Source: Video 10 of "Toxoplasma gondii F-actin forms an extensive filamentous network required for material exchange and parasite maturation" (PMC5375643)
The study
The authors express an actin chromobody, a small single-chain camel antibody that binds filamentous actin (F-actin), in Toxoplasma growing inside human foreskin fibroblasts. They use it to follow F-actin in live parasites, which divide together inside a vacuole in the host cell.

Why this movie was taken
It is one of a pair of photobleaching (FRAP) movies, one aimed at F-actin inside the parasite and the other at F-actin in structures outside it. By its caption this is the one inside the cell, though the bleached spot is not marked in the frames. The parasites stably express Cb-Emerald (chromobody fused to a green fluorescent protein, shown in grey); probe not bound to actin gives a diffuse cytosolic signal. A 405 nm laser bleaches a chosen region. The methods give three images before the bleach and one image per second, so the printed clock, 00:00 to 00:34, is read as minutes:seconds. Single widefield panel, no drug treatment stated. Scale bar 5 µm.

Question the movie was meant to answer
After bleaching, does the Cb-Emerald signal in the bleached region change, and if so how fast and where?

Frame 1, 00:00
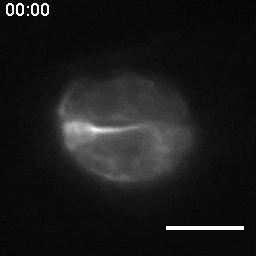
Two or so Toxoplasma tachyzoites probably share this young vacuole, pressed lengthwise together inside a host fibroblast. In Toxoplasma, formins nucleate actin filaments. These were long thought to be very short, but purified native filaments grow tens of micrometres long while treadmilling fast (PMC10902351), so a long strand can still turn over quickly. F-actin made by formin 3 at the posterior ends, around the residual body left by division, also helps daughters stay in communication and divide in step (PMC6372287).

Cb-Emerald reports this actin in two pools: probe bound to filaments, and free probe diffusing in the cytosol. Bleaching one region will test how readily unbleached molecules replace the bleached ones. Return of signal could reflect cytosolic diffusion, exchange of probe on stable filaments, filament turnover or delivery from a connected parasite, so recovery alone will not measure actin turnover.

The system now looks unbleached. Dim, diffuse signal fills the parasite bodies, as expected of free probe, while the strongest signal forms a tapering strand about 3–4 µm long along the boundary between the cells, consistent with bundled F-actin. The strand broadens into a bright wedge at one end of the vacuole, possibly a posterior pole or the residual body. Widefield blur leaves unclear whether the strand lies within one parasite or between two.

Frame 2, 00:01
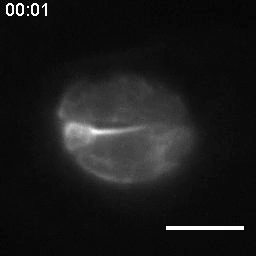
The parasites keep their main F-actin structure in place over this second, and no region loses signal abruptly, so the bleach has probably not happened yet, in line with the three pre-bleach images described. The Cb-Emerald strand stays anchored to the bright wedge and keeps its length and taper, bending only slightly. The bundle therefore persists as a whole, though its filaments or bound probe could still be exchanging invisibly at steady state; only the bleach can reveal that.

The wedge now looks like a rounded compartment about 2 µm across, with a brighter rim and dimmer interior. That would fit F-actin lining the edge of a residual body or a parasite's posterior end, but a small focus shift could produce the same look. Fainter patches in the cytosol and near the strand also change shape, perhaps because short filaments move or turn over within a second, although widefield blur and noise make this uncertain.

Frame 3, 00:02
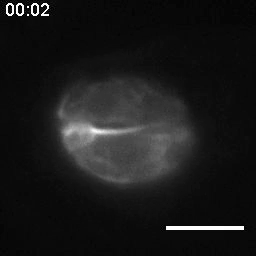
The parasites' F-actin seems to be in two states: a persistent strand, and a much more changeable network at the wedge. The Cb-Emerald strand keeps its length, taper and attachment, curving slightly more smoothly. Within the wedge, the rim seen a second ago has given way to a short oblique streak at the outer edge and a dimmer patch beneath it, which weakens my earlier idea of a steady actin-lined compartment.

A faint spot at the adjacent end of the neighbouring parasite now extends as a thin arc along its edge, perhaps cortical filaments. Short filaments being moved by myosin, or assembling and disassembling, could redistribute probe this fast, but a focus shift could also bring different filaments into view.

No region goes abruptly dark, so this is probably the last pre-bleach image. It sets a useful caution: the wedge's signal already varies from second to second, so small changes there after the bleach need not be recovery.

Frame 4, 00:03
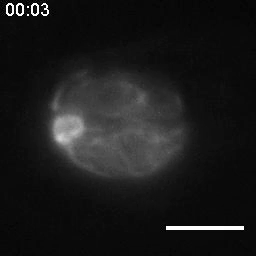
The bundled F-actin has lost more than 90% of its Cb-Emerald contrast in this one interval, and the laser is the likeliest cause. The strand is gone along its whole 3–4 µm, leaving at most a faint trace beside the wedge, which fits a bleach right after the third image; in the study's marked movie of a bleached parasite, the bleach also falls at this point. The cytosol around the strand shows no dark hole. Free probe may mix back quickly, but in that other movie the bleached area stayed dimmer for several seconds, so a loss as narrow as the strand itself is not fully explained.

Bleaching alone cannot explain everything. The wedge has become a rounded, almost evenly bright body about 2 µm across that gains nearly 10% in signal, with a brighter spot at its outer edge. The whole vacuole has shifted about 0.7 µm, and a new patch has appeared in the neighbouring parasite. A focus change, or a longer pause during bleaching than the clock shows, could do this; the scene changes here about as much as it otherwise does over 20–30 seconds. So could the strand breaking or retracting into that body.

The rounded body returning means I discounted a discrete compartment too quickly at 00:02.

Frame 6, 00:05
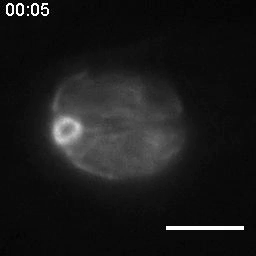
The parasites now concentrate their F-actin in a shell around the compartment at the vacuole's edge, while the strand beside it has not returned. Over two seconds the evenly bright body resolves stepwise into a closed Cb-Emerald ring, still just under 2 µm across, as its interior dims and the brighter outer spot merges into the rim. This supports the earlier idea of an actin-lined residual body or posterior pole, where filaments could help hold daughters together. A focal plane settling through the middle of a stable shell would look the same, so I would not call this ring assembly.

The strand leaves only a faint trace from the ring, so bound probe has not been visibly replaced within about two seconds, if the strand is still there and in focus. The neighbouring parasite's cortical arc lengthens to about 3 µm, while its interior patch fades and spreads, perhaps short filaments redistributing or, again, focus.

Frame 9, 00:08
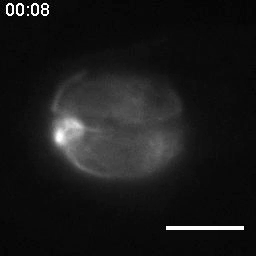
The parasites begin to show the first part of the F-actin strand again, starting at the ring. About three to five seconds after the probable bleach, the faint trace sharpens into a thin filament roughly 1 µm long, rooted where the ring has drawn out into a point, while the farther 2–3 µm stays dim. Its contrast is only about 15% of the pre-bleach level. The strand always tapered away from the ring, so even relabelling along a surviving bundle would become visible first at this end; supply from the ring, by filament elongation or by myosin sliding existing filaments outward, would look similar. Refocusing of a tilted strand also remains possible.

The F-actin elsewhere is redistributing too. Cb-Emerald builds steadily into a focus at the ring's outer edge over three seconds, close to where a spot appeared at 00:03, so this may be a recurring site of filament bundling or assembly. In the lower parasite, a cortical arc 2–3 µm long brightens along the edge leading to the ring, perhaps filaments assembling there or coming into focus. The compartment persists, but its actin coat is not static.

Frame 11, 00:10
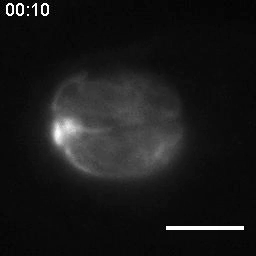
The parasites keep restoring the F-actin strand outward from the compartment. Its visible Cb-Emerald trace lengthens from about 1 to nearly 2 µm, roughly half the original, and remains dim about seven seconds after the probable bleach. The tip's apparent advance, about 0.3–0.4 µm/s, would be fast for filament elongation alone: measured rates for purified Toxoplasma actin give only about 0.06 µm/s at 16 µM monomer (calculated from PMC10902351). Sliding of existing filaments by myosin may contribute; so might labelling of a persistent, tapered bundle, whose outer part would cross the visible level later.

Over the last second, the ring's F-actin becomes two joined masses, an elongated one at the outer edge and another at the base of the strand. This resembles the pre-bleach wedge, and it returns as the strand becomes clearer, just as both were lost together at 00:03. A tilting or refocusing compartment could therefore produce part of this recovery.

The lower parasite's cortical arc now runs up to the compartment's base, while the neighbour's arc dims and gains an inward hook, probably filaments rearranging or moving through focus.

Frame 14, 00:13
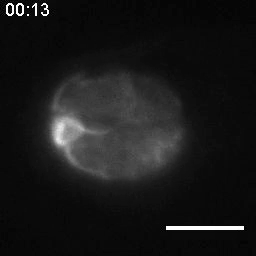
The parasites' F-actin strand recovers in signal rather than length here: its tip barely moves and the visible trace stays just under 2 µm. After two blurred seconds it sharpens and brightens at 00:13, about ten seconds after the probable bleach, with its end bent upward and roughly a third of its pre-bleach contrast near the root. The stalled tip argues against steady elongation or sliding at the earlier rate. Fresh probe binding along a surviving bundle, or local filament turnover, fits better, though the missing far part means recovery is partial.

The compartment's Cb-Emerald resolves again into an outer wall around a dimmer interior, tapering into the strand. This corrects 00:10: the strand is clear without the two-mass wedge, so the two need not appear together, although sharper focus may still account for some of the brightening.

Cortical arcs of the flanking parasites also converge on the compartment, and the lower one stays continuous with its base, as it was at 00:10. That strengthens the residual body or joined posterior end reading, where F-actin probably links the cells.

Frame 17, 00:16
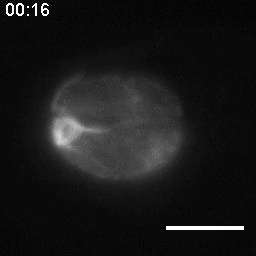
The parasites' F-actin strand keeps regaining signal without growing. About 13 seconds after the probable bleach, its root is thicker and somewhat brighter, while the bright part still ends just under 2 µm from the compartment and its bent tip has straightened. A very faint line now seems to continue from the tip along the boundary between the cells. If real, it would mean the far half survives with little bound probe, favouring gradual relabelling or local turnover along an existing bundle over regrowth, though focus could also reveal it.

The actin around the compartment rearranges meanwhile. Its even outer wall gives way to a brighter lower corner, and the dim interior narrows from about 1 to 0.6 µm. The lower parasite's cortical arc fades over three seconds to a stub, while the opposite arc persists, so simple whole-field defocus is unlikely; filament disassembly, movement or tilt could explain it. I leaned too heavily on that arc at 00:13 as evidence of a link between cells.

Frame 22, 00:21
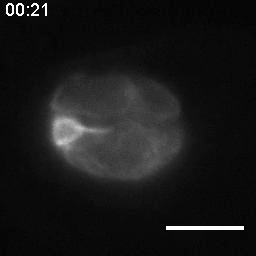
The parasites' F-actin strand has probably reached a plateau about 18 seconds after the likely bleach: it stays just under 2 µm long with little further gain in Cb-Emerald. Its free end bows for about three seconds and straightens by 00:20 while the root stays fixed, suggesting a flexible, anchored bundle pushed by cytoplasmic motion or pulled by myosin. A steady length is compatible with continuing filament turnover. The faint extension I saw at 00:16 does not persist, so it is poor evidence that the far half survived; that half may be lost, tilted out of focus or still unlabelled.

Around the compartment, the dim interior widens again and the actin wall looks thinner and more even, leaving a small focus at the lower corner. The opposite parasite's cortical arc now fades too, so focus or tilt is harder to exclude than I suggested at 00:16. The lower parasite's diffuse patch spreads around a darker oval, possibly an organelle excluding probe.

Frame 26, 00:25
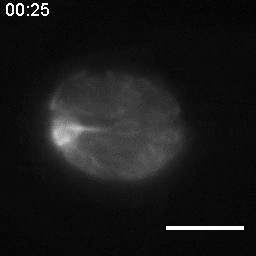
The parasites keep the recovered F-actin strand rooted and a little under 2 µm long about 22 seconds after the probable bleach, but its Cb-Emerald eases rather than gains: contrast near the root falls by about a fifth between 00:21 and 00:25, and by more farther out, while the distal part is still missing. General fading of the parasites over these seconds is only 1–2%, so the strand is probably tilting, moving out of focus or losing some filaments.

Meanwhile, the compartment's dim interior fills to an almost even brightness by 00:23. By 00:25 its signal separates into a mass at the lower outer edge and a band running into the strand, much like the two masses at 00:10. Filaments moving or turning over around a flexible compartment could do this, though tilt or focus remains possible.

At 00:03 the compartment also looked filled, but the strand was almost absent; now the strand dims yet stays clear, so a change in the compartment's view need not hide it, which modestly favours bleaching as the cause of that loss.

In the lower parasite, a faint loop about 2 µm long appears by 00:23, then leaves a single line, perhaps short-lived filaments beside an organelle.

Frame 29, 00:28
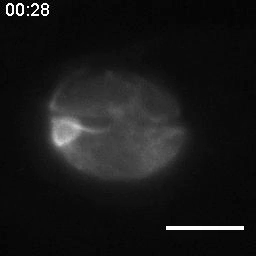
The parasites keep their F-actin strand anchored and flexible about 25 seconds after the probable bleach, with no clear further recovery. Its visible part shrinks to about 1 µm at 00:26, then returns to nearly 2 µm by 00:28, now bowed with a faint, upturned tip. The root stays put, so the far part probably swings out of focus and back, pushed by cytoplasmic motion or pulled by myosin. This reversal is as fast as the advance I described at 00:10, so that earlier movement is weak evidence for elongation or sliding.

The compartment's F-actin again resolves into a closed wall around a dimmer interior, and the strand runs smoothly into its upper side. The bundle may therefore merge with the actin coat, which would explain the fixed root.

In the flanking parasites, a small Cb-Emerald focus brightens at 00:26 and then spreads, one cortical arc sharpens, and the line in the lower cell fades. Short filaments may be assembling and dispersing, but movement through focus could look the same.

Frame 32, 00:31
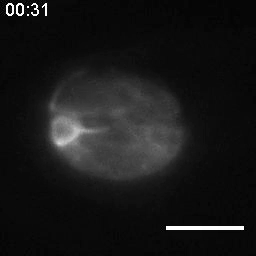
The parasites' F-actin strand remains at its recovery plateau about 28 seconds after the probable bleach: it straightens from its bow over two seconds, yet its visible length stays just under 2 µm and its Cb-Emerald signal does not clearly rise. Bending without a change in length fits a flexible bundle, relaxing or being pushed by cytoplasm or myosin. Filament or probe exchange may continue unseen, while the far half remains missing.

The compartment briefly fills with signal, then opens again into a closed actin wall around a dim interior, with the strand leaving its pointed apex. The smooth merging with the upper wall that I used at 00:28 to explain the fixed root therefore depends partly on view. One focus at the lower corner persists throughout, perhaps a denser filament bundle or attachment site.

The opposite parasite's cortical arc extends to about 3 µm, as it appeared early on. Its return suggests a lasting peripheral structure moving through focus, although filament reassembly is possible.

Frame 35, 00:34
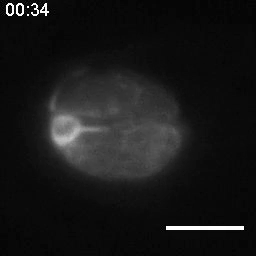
The parasites end the recording with the F-actin strand back at its plateau, about 31 seconds after the probable bleach. It stays rooted, nearly straight and just under 2 µm long; its Cb-Emerald rises slightly over these three seconds, but only to the level it held at 00:17–00:22. Near the compartment the strand has about 45% of its pre-bleach contrast, farther out less than a third, and beyond about 2 µm almost none. Most of the return near the compartment came within 10–14 seconds. Fast exchange of filaments or probe on a surviving stretch fits this. A slower or lost distal part, depletion of the unbleached probe pool, or tilt could explain the incomplete recovery, so this is not a measured rate of actin turnover.

The compartment's actin wall rounds up around its dim interior, and the lower-corner focus spreads into a thicker band along that side. That weakens my 00:31 idea of a discrete attachment site; filaments may be redistributing within the wall.

The opposite parasite's cortical arc shortens again to a stub of about 1 µm, through focus or filament loss. A small focus in its cytosol persists while changing shape, perhaps a mobile cluster of short filaments.

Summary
Toxoplasma tachyzoites sharing a vacuole hold F-actin in two main places: a strand along the boundary between cells, and a coat around a 2 µm compartment at one end, probably a residual body or joined posterior end. Free Cb-Emerald fills the cytosol. In other work, formin-3 actin at the residual body keeps daughters in communication (PMC6372287).

From 00:00 to 00:02 the strand persists at 3–4 µm while the wedge-shaped compartment varies. By 00:03 the strand has lost over 90% of its contrast, most likely bleached, and the compartment looks rounder and slightly brighter. A filament about 1 µm long reappears from the compartment by 00:08, reaches nearly 2 µm by 00:10 and brightens until about 00:16–00:17. It then bends around a fixed root and briefly dims and shortens at 00:25–00:27, with no net gain through 00:34. The distal part never clearly returns.

The compartment alternates between filled, tapered and ring-like views, and a cortical arc in the lower parasite comes and goes between 00:05 and 00:16. Actin there moves, turns over or tilts. Filament turnover and probe exchange on a surviving bundle could both explain the recovery.

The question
Partly. Cb-Emerald does return, assuming the strand was the bleached region. Within 0.8 µm of the compartment, contrast falls to about 7% of its pre-bleach value at 00:03, passes half of its final level near 00:12 and settles at about 45% by 00:17, roughly 14 seconds after the bleach. Farther out it reaches less than 30%, and beyond about 2 µm almost nothing. By its caption, F-actin in the network outside the parasites recovers in 60 s in the paired movie.

The movie does not identify the cause. The bleach is unmarked, the vacuole shifts about 0.7 µm at 00:03, and widefield focus varies: at 00:26 the strand loses half its contrast without any visible bleach and regains much of it in two to three seconds. Its position between cells also leaves open whether it lies inside one parasite, as the caption implies. The 14 seconds is therefore an apparent recovery time, not a turnover rate.

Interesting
1. The compartment rounds up and gains signal just as the strand disappears (00:00–00:02 versus 00:03); the signal over both together drops only about 1%. The strand may have been cut and pulled in, or tilted, as well as bleached. Confidence is low: unbleached areas also brighten at the bleach in Video 5, and the compartment is round with the strand present at 00:34. Graded laser doses with 3D imaging and a membrane marker would test this.

2. Recovery grades away from the compartment and stops at about 2 µm (00:13–00:34). The compartment could supply filaments or probe, or the far part could be lost or less dynamic. Confidence is moderate for the pattern, low for the cause. Bleaching either end separately, with jasplakinolide or formin depletion, would help; photoconvertible probe in the compartment would reveal supply.

3. The strand bends around a fixed root (00:17–00:31), suggesting an anchored, flexible bundle. Single Toxoplasma filaments have a persistence length of 8–9 µm (PMC11786770), so thermal motion could bend a thin, loosely coupled bundle this much without myosin. Confidence is moderate for anchoring, low for the driver. Fast volumetric imaging with a posterior marker, and depletion of MyoI or MyoJ, which sit at the residual body and basal pole (PMC5477499), would test it.

